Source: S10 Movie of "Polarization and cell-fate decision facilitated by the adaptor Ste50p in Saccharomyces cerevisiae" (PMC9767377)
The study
The authors treat Saccharomyces cerevisiae cells with the mating pheromone α-factor and follow single cells by time-lapse microscopy, to ask where Ste50p, an adaptor in the pheromone signalling pathway, is found, how much of it there is, and how this relates to cell shape. Pheromone-treated cells can grow a mating projection, called a shmoo, but not all cells do.

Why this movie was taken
It is one of a set following the cellular level of Ste50p in single cells treated with 2 µM α-factor. Cells express Ste50p tagged with GFP; the paper describes a ste50Δ bar1Δ strain carrying STE50-GFP on a low-copy plasmid under its natural promoter. Left: GFP fluorescence in a false-colour scale (no colour key is given; apparently dark red is low, yellow to white high). Right: the same field in DIC, showing cell shape. The paper describes imaging every 10 min for 8 to 12 h; this file has 39 frames, without a printed clock or scale bar.

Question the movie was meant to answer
Does the amount of Ste50p in a cell change over time in pheromone, and how does this compare with any change in cell shape?

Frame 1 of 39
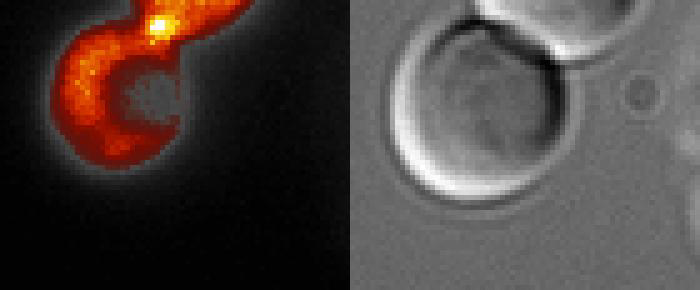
The budding yeast cell here senses mating pheromone through Ste2, a G-protein-coupled receptor. In other work, the freed Gβγ and Cdc42 activate the kinase Ste20, and Ste50p helps by binding the MAPKKK Ste11 and tethering it near the membrane, where Ste20 can reach it. Ste11 then signals through Ste7 to Fus3 and Kss1, which drive mating genes, G1 arrest and polarised growth into a shmoo. Without the Bar1 protease, the cell cannot degrade α-factor, so the stimulus should persist. The movie asks whether Ste50p abundance holds steady or changes under it, and whether any change tracks shape.

At the start, the cell is still round in DIC, with no projection, so polarised growth is not yet visible. Ste50p-GFP fills a broad crescent of cytoplasm around a dim region on one side, probably a large vacuole that excludes the protein; no clear rim of Ste50p marks this cell's membrane. The strongest signal sits at the contact with the partly visible neighbour, apparently on the neighbour's side. It could be a polarised Ste50p patch in that cell, or simply overlapping or thicker cytoplasm; one frame cannot decide. Plasmid copy number could also make the two cells differ in Ste50p level.

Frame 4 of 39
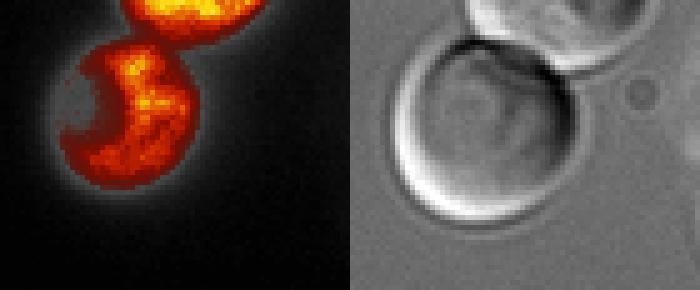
The cell stays round and unpolarised over what should be about 30 minutes, while its interior rearranges. The dim compartment, probably the vacuole, moves from one flank through the cell centre to the opposite flank, and Ste50p-GFP fills whatever cytoplasm is left. The shifting crescent therefore reports where cytoplasm is displaced, rather than Ste50p being recruited to a membrane site; no rim or cortical cap appears. Vacuole movement or remodelling could explain this. The cell turning is also possible, though its contact with the neighbour stays put.

Ste50p looks slightly brighter in places by the end, but cytoplasm packed into the focal plane could do that, so a real rise in abundance is not established. Any enlargement is slight, and neither a shmoo nor a bud forms.

The neighbour's bright spot fades within a frame or two, while its signal becomes strong across the visible cytoplasm. That weakens the idea of a stable polarised patch there.

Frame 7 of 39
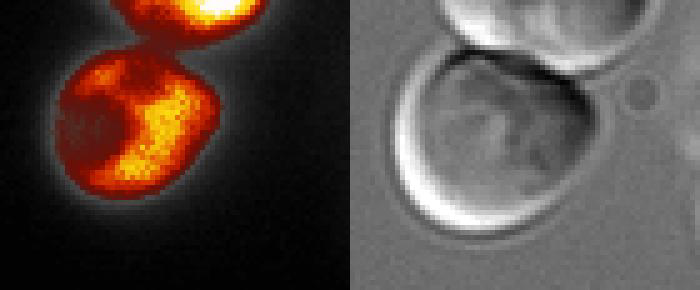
The cell breaks its round symmetry and begins to polarise. Its side facing away from the large vacuole, next to the neighbour contact, starts to angle outward, and by the end it forms a blunt shoulder that DIC confirms as a real change of outline. In pheromone-treated yeast, Cdc42 and actin cables typically focus secretion and wall growth at one site, so this is probably an early shmoo; a bud would normally start with a narrower neck.

Ste50p-GFP also rises, unevenly but most clearly by the last frame, when a broad bright band fills the cytoplasm on the growing side. The vacuole now keeps its place, so displaced cytoplasm explains less of this brightening than before, and a real rise in Ste50p looks likelier, though focus and cell thickness still matter. The band lies behind the shoulder rather than along its edge, so cortical recruitment is not evident. A second dim area, perhaps a vacuole lobe or the nucleus, appears near the contact.

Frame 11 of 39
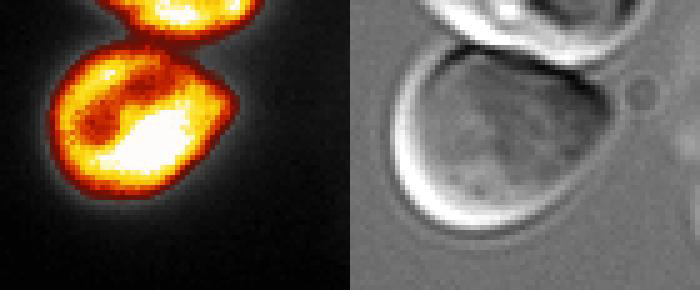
The cell keeps growing at the site it chose: the shoulder sharpens into a short, broad-based point by frames 8 and 9, then extends slightly. This strengthens the reading of an early shmoo, with secretion and wall synthesis still focused there.

Ste50p climbs over the same period, most steeply after the point has formed. By the end it is brighter even in the cytoplasm on the far side, and the partly visible neighbour brightens too. Cytoplasm moving around would not raise both sides together, so Ste50p has probably accumulated, through more synthesis, slower turnover, or lack of dilution by division; focus could still contribute. The brightest mass sits in the cell body behind the point, so Ste50p is abundant but not visibly concentrated at the tip.

The vacuole does not stay put as I suggested; its dim compartments shift and change shape from frame to frame, ending as two smaller, connected areas. Local brightness therefore remains a poor guide to Ste50p targeting.

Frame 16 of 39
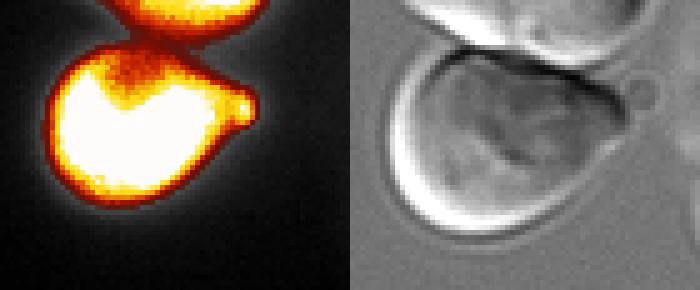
The cell keeps accumulating Ste50p while its projection narrows. Over about 50 minutes, the brightest level spreads from one band to most of the cytoplasm, while the cell body enlarges only slightly. Redistribution alone is therefore a poor explanation; net synthesis probably exceeds loss and dilution. Much of the body now sits at the top of the display scale, so any further rise there would be hidden.

Growth has probably become focused on a smaller patch of cortex, because the broad point gives way to a slim, blunt extension with a concave flank in DIC. This could be a maturing shmoo, but the narrower base makes a bud harder to exclude than I implied.

Ste50p extends into the projection and, in the latest frame, forms a small bright spot at its tip. That is the first hint of tip enrichment, but tip signal also rose and fell just before, so focus or moving cytoplasm could explain it. The vacuole-like areas keep merging and separating.

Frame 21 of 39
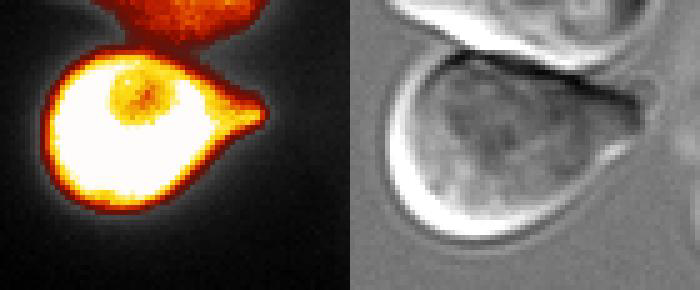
The cell keeps pushing out its projection from the chosen site: over about 50 minutes it lengthens by roughly a tenth of the body's width, not much slower than in the 50 minutes before, and keeps tapering from a broad base. A bud would usually swell into a rounded daughter in that time, so a shmoo again looks likelier, and the narrow base I stressed earlier counts for less. Polarised secretion has probably stayed at one cortical site.

Ste50p does not form a lasting patch at the tip, though it returns there. The bright spot lasts into the next frame, disperses, gives way to a streak continuous with the body, reappears as a small bright spot right against the tip at frame 20, and fades by the end. This fits cytoplasm and perhaps organelles shifting in a thin projection better than stable recruitment, but brief recruitment is not excluded. Ste50p in the body remains high, but saturation hides whether it still rises.

The vacuole-like compartment draws away from the neighbour contact and ends rounded, with Ste50p-rich cytoplasm around it. The visible part of the neighbour dims meanwhile, perhaps because its own vacuole moves there; falling Ste50p is also possible, but most of that cell is out of view.

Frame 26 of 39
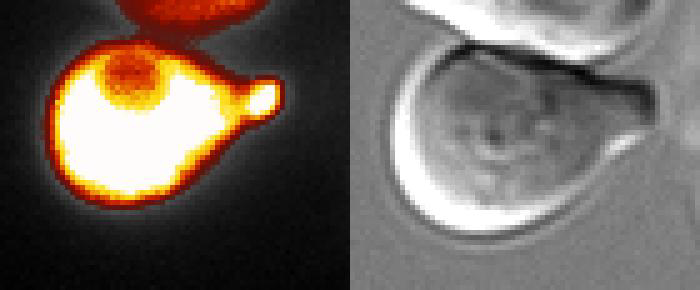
The cell now repeatedly concentrates Ste50p at the end of its projection, which revives the tip enrichment I had discounted. The tip signal strengthens to the top of the display scale, weakens about 10 minutes later, then recovers and fills most of the tip by the end. The neck behind it stays dimmer throughout the later frames, although it is at least as thick, so simple spillover of cytoplasm from the body explains this poorly. Ste50p could be cycling on and off a polarity site with Ste11, near Cdc42 and Ste20; focus, or an organelle excluding it from the neck, could contribute. It forms a blob rather than a thin cortical cap, so membrane binding is not shown.

Growth itself is slight: DIC shows a small extension and a blunter end. Tip Ste50p therefore changes faster than shape. A small bud remains possible, but the long, tapering base still favours a shmoo.

The vacuole-like compartment settles against the cortex near the neighbour and darkens, probably as more of it enters focus. Body Ste50p stays high, its trend hidden by saturation.

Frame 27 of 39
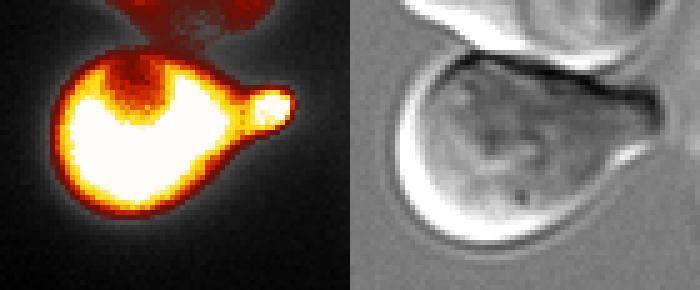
The cell holds its Ste50p-rich tip for another 10 minutes or so, instead of losing it within one frame as before. The strong signal now fills a slightly larger, rounder tip, while the neck stays dimmer, so a tip pool separate from the body looks a little more convincing. It still fills the tip as a blob rather than lining the cortex, so it could be Ste50p held near the polarity site or simply cytoplasm beyond an organelle-filled neck. DIC shows almost no extension once the small drift of the whole cell is allowed for, so a clear burst of growth does not accompany the signal. The rounder end keeps a small bud possible.

The vacuole-like compartment now presses right up to the cortex beside the neighbour, displacing the thin Ste50p layer there. The brightest area of the body pulls in slightly from the far edge and the neighbour dims. A focus change could do both, so I would not call it Ste50p loss yet.

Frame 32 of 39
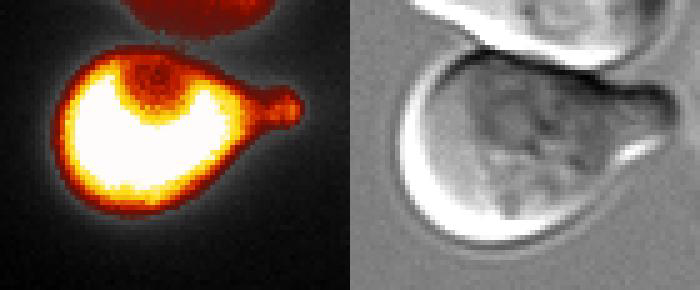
The cell loses most of the Ste50p signal from its projection while keeping the projection itself. The tip fades within one frame, partly recovers in the next, then declines until tip and neck are both far dimmer than the body. The persistent tip pool I favoured at frame 27 was therefore transient. Ste50p may have left a weakening polarity site, but organelles filling the narrow extension, or the projection tilting out of focus, could also dim it.

Growth does not follow the tip signal: DIC shows the projection still lengthening slowly, by roughly 6% of the body's width in about 50 minutes, much as when the tip was bright, and its end becomes a rounder knob. The projection therefore does not need a continuously bright tip either to persist or to creep forward. The knob keeps a bud possible, though its very slow growth still fits a shmoo better.

Ste50p stays at the top of the scale in most of the body, so its trend there remains largely hidden; that zone retreats somewhat from the projection base, perhaps an early decline or a focus shift. The probable vacuole stays beside the neighbour, whose own dim signal flickers without a lasting trend.

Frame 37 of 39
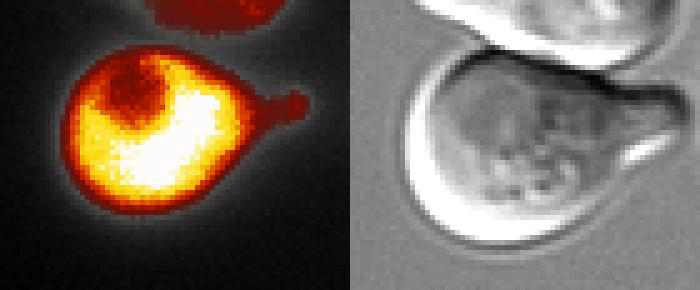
The cell now probably lowers its Ste50p level, more sharply than the slight retreat of the bright zone before. From about frame 34 that zone shrinks step by step, losing about half its area over roughly 30 minutes, first at the edges and then across the side far from the projection, leaving a band on the projection side. The cell body does not visibly enlarge, so dilution by growth explains this poorly; degradation may be outpacing synthesis, perhaps as the pheromone response adapts. Photobleaching or focus could contribute; the neighbour dims only slightly, but it already sits near the bottom of the display scale, so it is a weak control. The probable vacuole darkens and shifts away from the projection, so displaced cytoplasm may explain part of the lopsided loss.

The projection keeps its knob in DIC and barely lengthens, so the cell retains its shape while Ste50p falls. A weak tip signal lingers from the earlier decline; at frame 36 it narrows to a small spot as the neck dims, and most of it is gone one frame later. With no swelling of the knob, a growing bud becomes less likely.

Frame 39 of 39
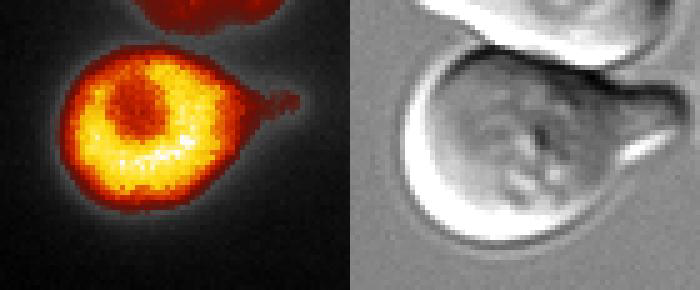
The cell continues to lose Ste50p from its body, and over these last 20 minutes or so the loss reaches the projection side that had held out. The brightest band breaks into a patch beside the projection and scattered spots, then into a thin streak below the probable vacuole, while the projection dims further. The neighbour does not clearly dim, which makes bleaching alone less likely. Degradation probably exceeds synthesis, but the vacuole moves inward, its edge blurs in DIC and signal over it rises, so a shift in depth may contribute.

The outline and knobbed projection hold in DIC, with no retraction or new growth. Over the whole movie, then, this cell raises Ste50p as the projection forms, keeps it high while growth slows, and lowers it after the shape is set. High Ste50p may support building the shmoo more than keeping it, though one cell shows only correlation. With no swelling knob, a shmoo remains the best reading.

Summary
Budding yeast senses α-factor through Ste2. In other work, Ste50p links the MAPKKK Ste11 to its membrane activator (PMC3252264, PMC2291563), and the cascade drives mating genes, G1 arrest and polarised growth. Times assume 10 min per frame, about 6.3 h in all. At first the cell is round, with moderate Ste50p-GFP in the cytoplasm around a probable vacuole. By about 60 min (frame 7) it breaks symmetry near its neighbour and Ste50p rises. By 100 min (frame 11) it has a broad point, and Ste50p is climbing steeply. By 150 min the point has narrowed into a projection and Ste50p saturates the display through most of the body; elongation continues to about 200 min, then slows. Ste50p comes and goes at the tip from about 150 min, is brightest there at 220 and 250–260 min, and has mostly faded by 310 min while the projection still creeps forward. Elongation all but stops at about 330 min, and from then body Ste50p falls quickly, probably because loss exceeds synthesis, but the knobbed projection remains to the end. It is most likely a shmoo; no swelling bud appears.

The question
Yes for this cell: Ste50p level changes, rising and then falling. The movie answers partly. Signal is low to moderate in frame 1, higher in frame 11, saturated in frames 21 and 32, and lower, though still above the start, in frame 39. The rise accompanies symmetry breaking and projection growth, becoming steepest after the point appears; the steep fall comes as elongation ends, without retraction. High Ste50p therefore coincides with building the projection, but neither order nor cause is settled. Saturation hides the true peak and may hide an earlier start to the fall; bleaching, focus and vacuole movement affect brightness. The visible part of the neighbour dims between about 100 and 260 min while this cell stays saturated, so the two do not fade together. This movie has no untreated or non-shmooing control. In the companion movies, two other shmooing cells (S11, S12) show the same rise and fall, with the projection dimming before the body, whereas non-shmooing cells (S13) brighten only modestly over a shorter film; display scales may differ, so this supports the pattern without proving a link.

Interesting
1. The projection outlasts high Ste50p (frames 34–39), and the steep fall starts about when elongation stops. Once built, the wall may hold the shape while signalling adapts. I am fairly sure of the persistence, less of the cause. Test by depleting Ste50p with a degron after shmoo formation, alongside a Fus3/Kss1 activity reporter and cycloheximide chases.

2. Ste50p brightens transiently at the tip (about frames 16–17, 20, 23 and 26–27), and elongation does not visibly speed up or slow down with it. It could cycle on and off a polarity site, or cytoplasm could simply fill the tip beyond an organelle-filled neck. Confidence is low. Test with fast confocal stacks of Ste50p, a Cdc42-GTP reporter and free cytosolic RFP; recruitment predicts tip enrichment relative to RFP.

3. The projection emerges beside the neighbour contact. At very high pheromone, other work shows that bud-site marks can direct shmooing, whereas at physiological doses the direction is random with respect to them (PMC4831791). If these cells are mother and daughter, that may apply here; the neighbour could instead supply a local cue. This is a guess from one cell. Test with bud-scar staining and *rsr1Δ* cells.

